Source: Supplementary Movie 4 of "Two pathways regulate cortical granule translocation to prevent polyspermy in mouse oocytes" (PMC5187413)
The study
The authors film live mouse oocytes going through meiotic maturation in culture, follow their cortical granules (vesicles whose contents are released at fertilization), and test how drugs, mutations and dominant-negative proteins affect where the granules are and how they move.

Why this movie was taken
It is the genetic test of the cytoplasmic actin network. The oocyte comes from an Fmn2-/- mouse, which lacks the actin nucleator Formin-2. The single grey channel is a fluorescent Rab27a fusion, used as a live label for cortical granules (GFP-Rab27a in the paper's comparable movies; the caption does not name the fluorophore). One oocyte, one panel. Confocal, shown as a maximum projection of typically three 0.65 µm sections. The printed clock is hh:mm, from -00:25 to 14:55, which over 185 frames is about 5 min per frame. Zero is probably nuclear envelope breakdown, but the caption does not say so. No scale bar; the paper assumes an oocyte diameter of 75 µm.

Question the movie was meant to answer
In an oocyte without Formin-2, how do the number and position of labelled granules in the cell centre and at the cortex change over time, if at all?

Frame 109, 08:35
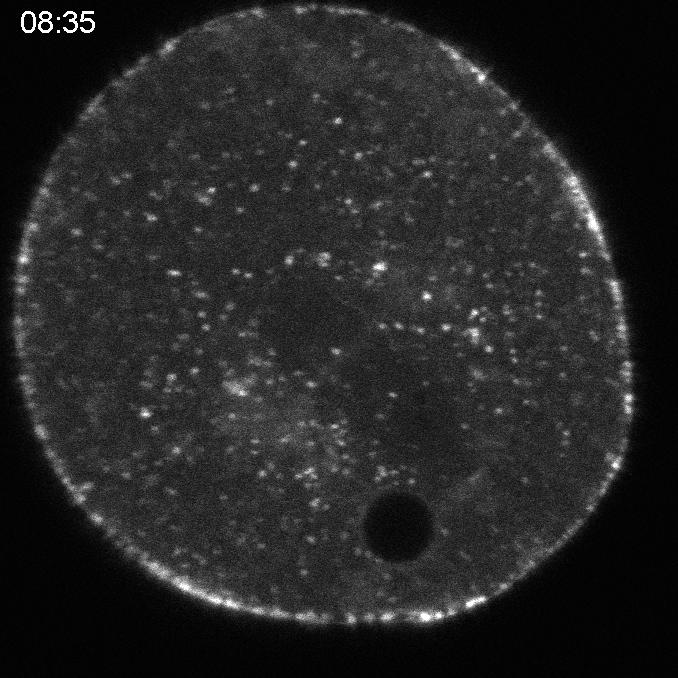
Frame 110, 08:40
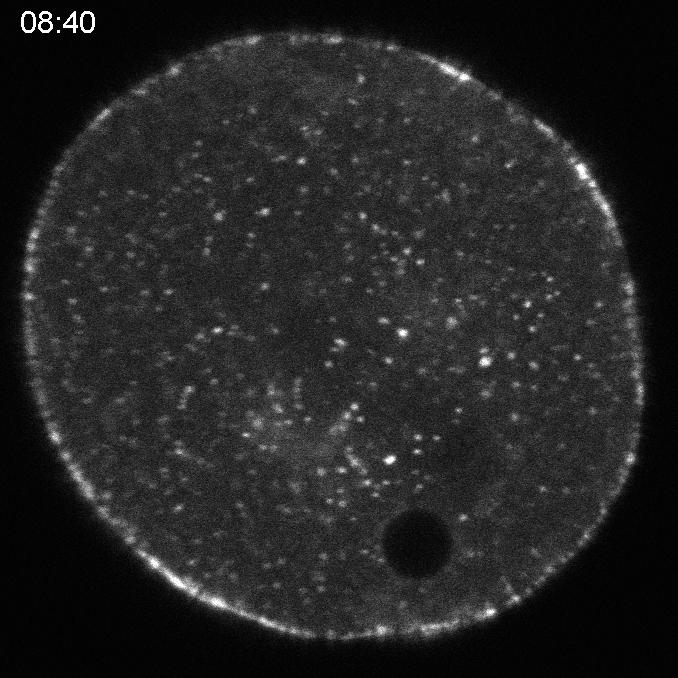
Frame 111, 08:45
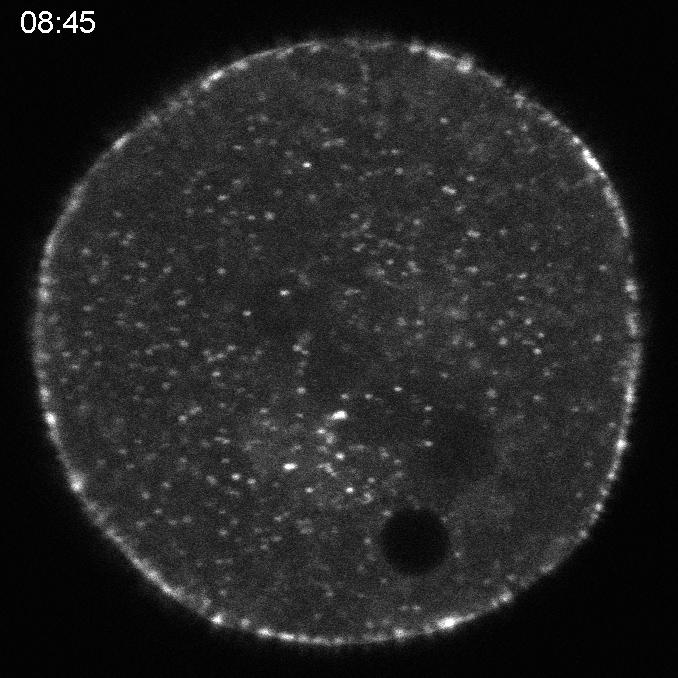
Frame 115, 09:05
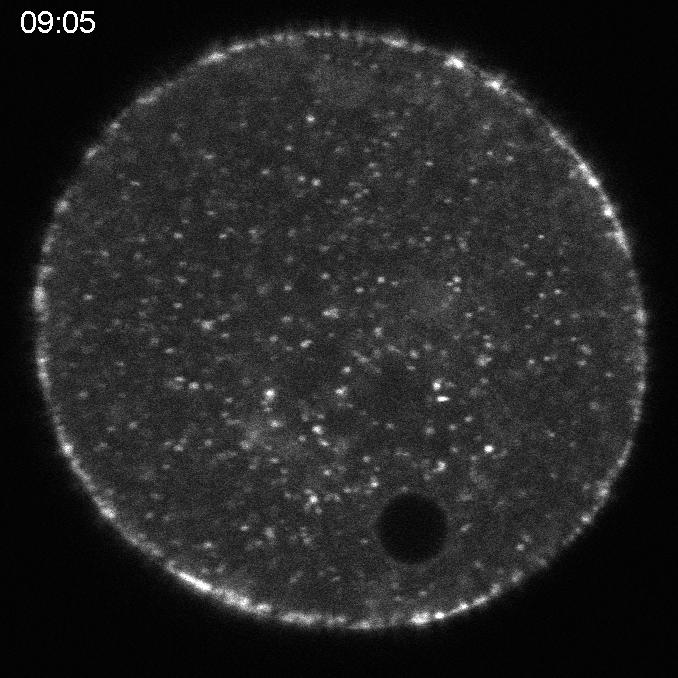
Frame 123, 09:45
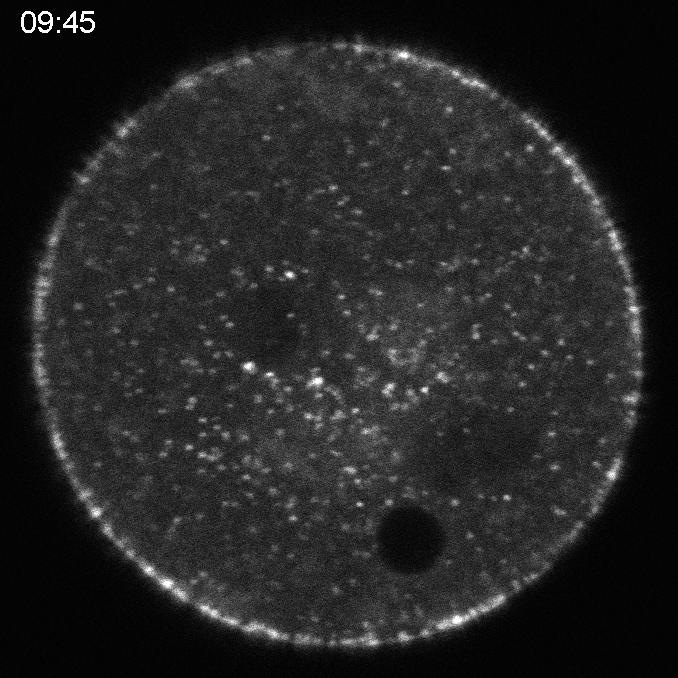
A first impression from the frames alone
Probable anaphase without division, then two granule-free domains grow and merge into one spindle-like zone. The frames show the dark bar lost by 08:30, then two lobes moving apart to about 26 µm by 08:45. From 09:45 to 09:55 two granule-free domains enlarge and draw closer, and by 10:05 there is one elongated zone. No furrow or polar body forms. A joined metaphase II spindle is described after loss of Spire1/2; seeing the sequence in an Fmn2-/- oocyte through vesicle exclusion alone would extend it to Formin-2. The growth and merger take only about 15-20 min, which suggests active attraction or shared microtubules. Chromosomes and tubulin are unlabelled, so the identities are inferred.

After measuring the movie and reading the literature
Failed egg division, then two spindle shadows join
In the one filmed mouse egg cell lacking the actin-builder Formin-2, the granule-free shadow of the spindle splits into two with no polar body seen, and about 75 minutes later two shadows become one; the chromosomes and spindle fibres were not labelled, and the same outcome is already described for loss of Formin-2's partner Spire.

The deciding tests cannot be run here. Chromosomes and tubulin are unlabelled, the section is about 2 µm deep, and there is one Fmn2-/- oocyte. Everything below is one event in 1 of 1 cell.

An oocyte normally moves its spindle to the cortex and expels half its chromosomes in a polar body. Without Formin-2 the spindle stays central and this division is known to fail. Here only cortical granules are labelled, so the spindle shows as a region they do not enter; the paper labels that shadow S in a control.

Part of the claim is wrong. The shadow fades after 07:50, but so does the width of a neighbouring droplet, and over f85-108 the two correlate at 0.92. At 08:30, back in focus, the shadow is large and lobed. The "loss" is mainly focus.

Two parts hold. From 08:30 to 08:45, at stable droplet width, the lobes go from 17 to 25 µm apart, and at 08:35-08:40 the cell lengthens near that axis (ratio 1.01 to 1.09), with a one-frame reversal at 08:45. No furrow or polar body is seen in section. This fits anaphase without completed division. Then, from 09:35, two dark domains grow about 30 µm apart with a granule-rich gap (1.3-1.4 times median); at 09:55 they are 20 µm apart and at 10:00 there is one 35 µm zone. Frame 125 is a focus jump, but frames 124 and 126 match, so two-to-one is not easily explained by focus.

Between these parts the record is broken. At 09:00-09:25 the dark signal is weak although the droplet is at its widest, and patches lie only 10-12 µm apart. So the 08:45 lobes cannot be followed into the 09:35 domains. The later shortening to about 19 µm coincides with focus drift. Two complete spindles, or halves of one long telophase spindle, cannot be told apart; active attraction is untested, and so is Formin-2 as the cause in this set.

None of five other movies shows the sequence, and none is Fmn2-/-. The control forms a polar body; cytochalasin D and Rab11aS25N oocytes keep one central zone.

The source paper does not report it: its Fmn2 curves end near 8 h. Pfender et al. 2011 filmed this outcome after Spire1/2 depletion, with labelled spindles, and call the Fmn2-less phenotype remarkably similar. Two older Fmn2 papers could not be opened and may show it. What may remain new is small: the granule-rich gap and its rapid disappearance, in one cell.

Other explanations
1) One spindle tilting or shifting through the section (about 0.15). For: focus drift erases the bar at f102-107; the lobes' disappearance at f114-119 suggests movement in depth that the droplet does not report. Against: f124 and f126 at matched droplet width show two domains 26 µm apart with a bright gap, then one zone; the cell shape changes when the lobes separate.
2) The halves of one long telophase spindle with granules crowding its midzone, which re-bipolarises (about 0.2). For: common axis; f126 zone still 35 µm long and lobed. Against: the two domains tilt and change shape independently at f123-125, with a wide granule-filled gap. Not separable without tubulin.
3) Granules or bright patches rearranging around a static spindle (about 0.05). Against: domain centres approach by about 10 µm in 10 min, f123-125, although f125 is off focus.
4) Segmentation or display artefact (below 0.03). Visible in raw frames.
5) Polar body outside the section, possibly resorbed (about 0.1, overlaps the main reading): not excluded.

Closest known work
Nearest opened: PMC3128265 (Pfender 2011). Same: after Spire1/2 depletion anaphase timing is normal, 68% (n=90) form no furrow, and after telophase "two separate spindles formed and finally fused with each other to create a joined metaphase II spindle"; it calls Fmn2-less phenotypes remarkably similar, with polar body failure from cytokinetic defects. Differs: labelled tubulin and histone, Spire1/2 RNAi; here Fmn2-/- seen by granule exclusion only. Left as new: one Fmn2-/- time-lapse, and granule-rich background in the gap that disappears as the domains join.
Dumont 2007 and Leader 2002 on Fmn2-/- oocytes: known only from citations, not opened; their titles give late-cytokinesis failure and polyploidy and they may already show this sequence.
PMC4383420 (opened): describes Fmn2-/- as normal spindle formation with failed migration and late cytokinesis; no merger in passages read.
PMC3072972 (opened): Arp2/3 inhibition, telophase I arrest without cytokinesis; no merger in passages read.
PMC6959240, PMC6168559 (opened): Fmn2 and spindle movement; no merger in passages read.

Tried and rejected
Fading of the bar at 08:00-08:25 as spindle disassembly: rejected, it follows the focus measure. Two-lobe view as a focus artefact: not supported for f124 versus f126 at matched droplet width, one pair only. Domain count as a specific test: rejected, the threshold cuts one zone in two in Rab11aS25N (about 15 µm apart) and at f138 here. Continuous separation from 08:45 to 09:55: rejected, lobes weak or 10-12 µm apart at 09:00-09:25. Deep furrow: none by solidity in f80-126. Later shortening as spindle compaction: not safe, focus drifts.

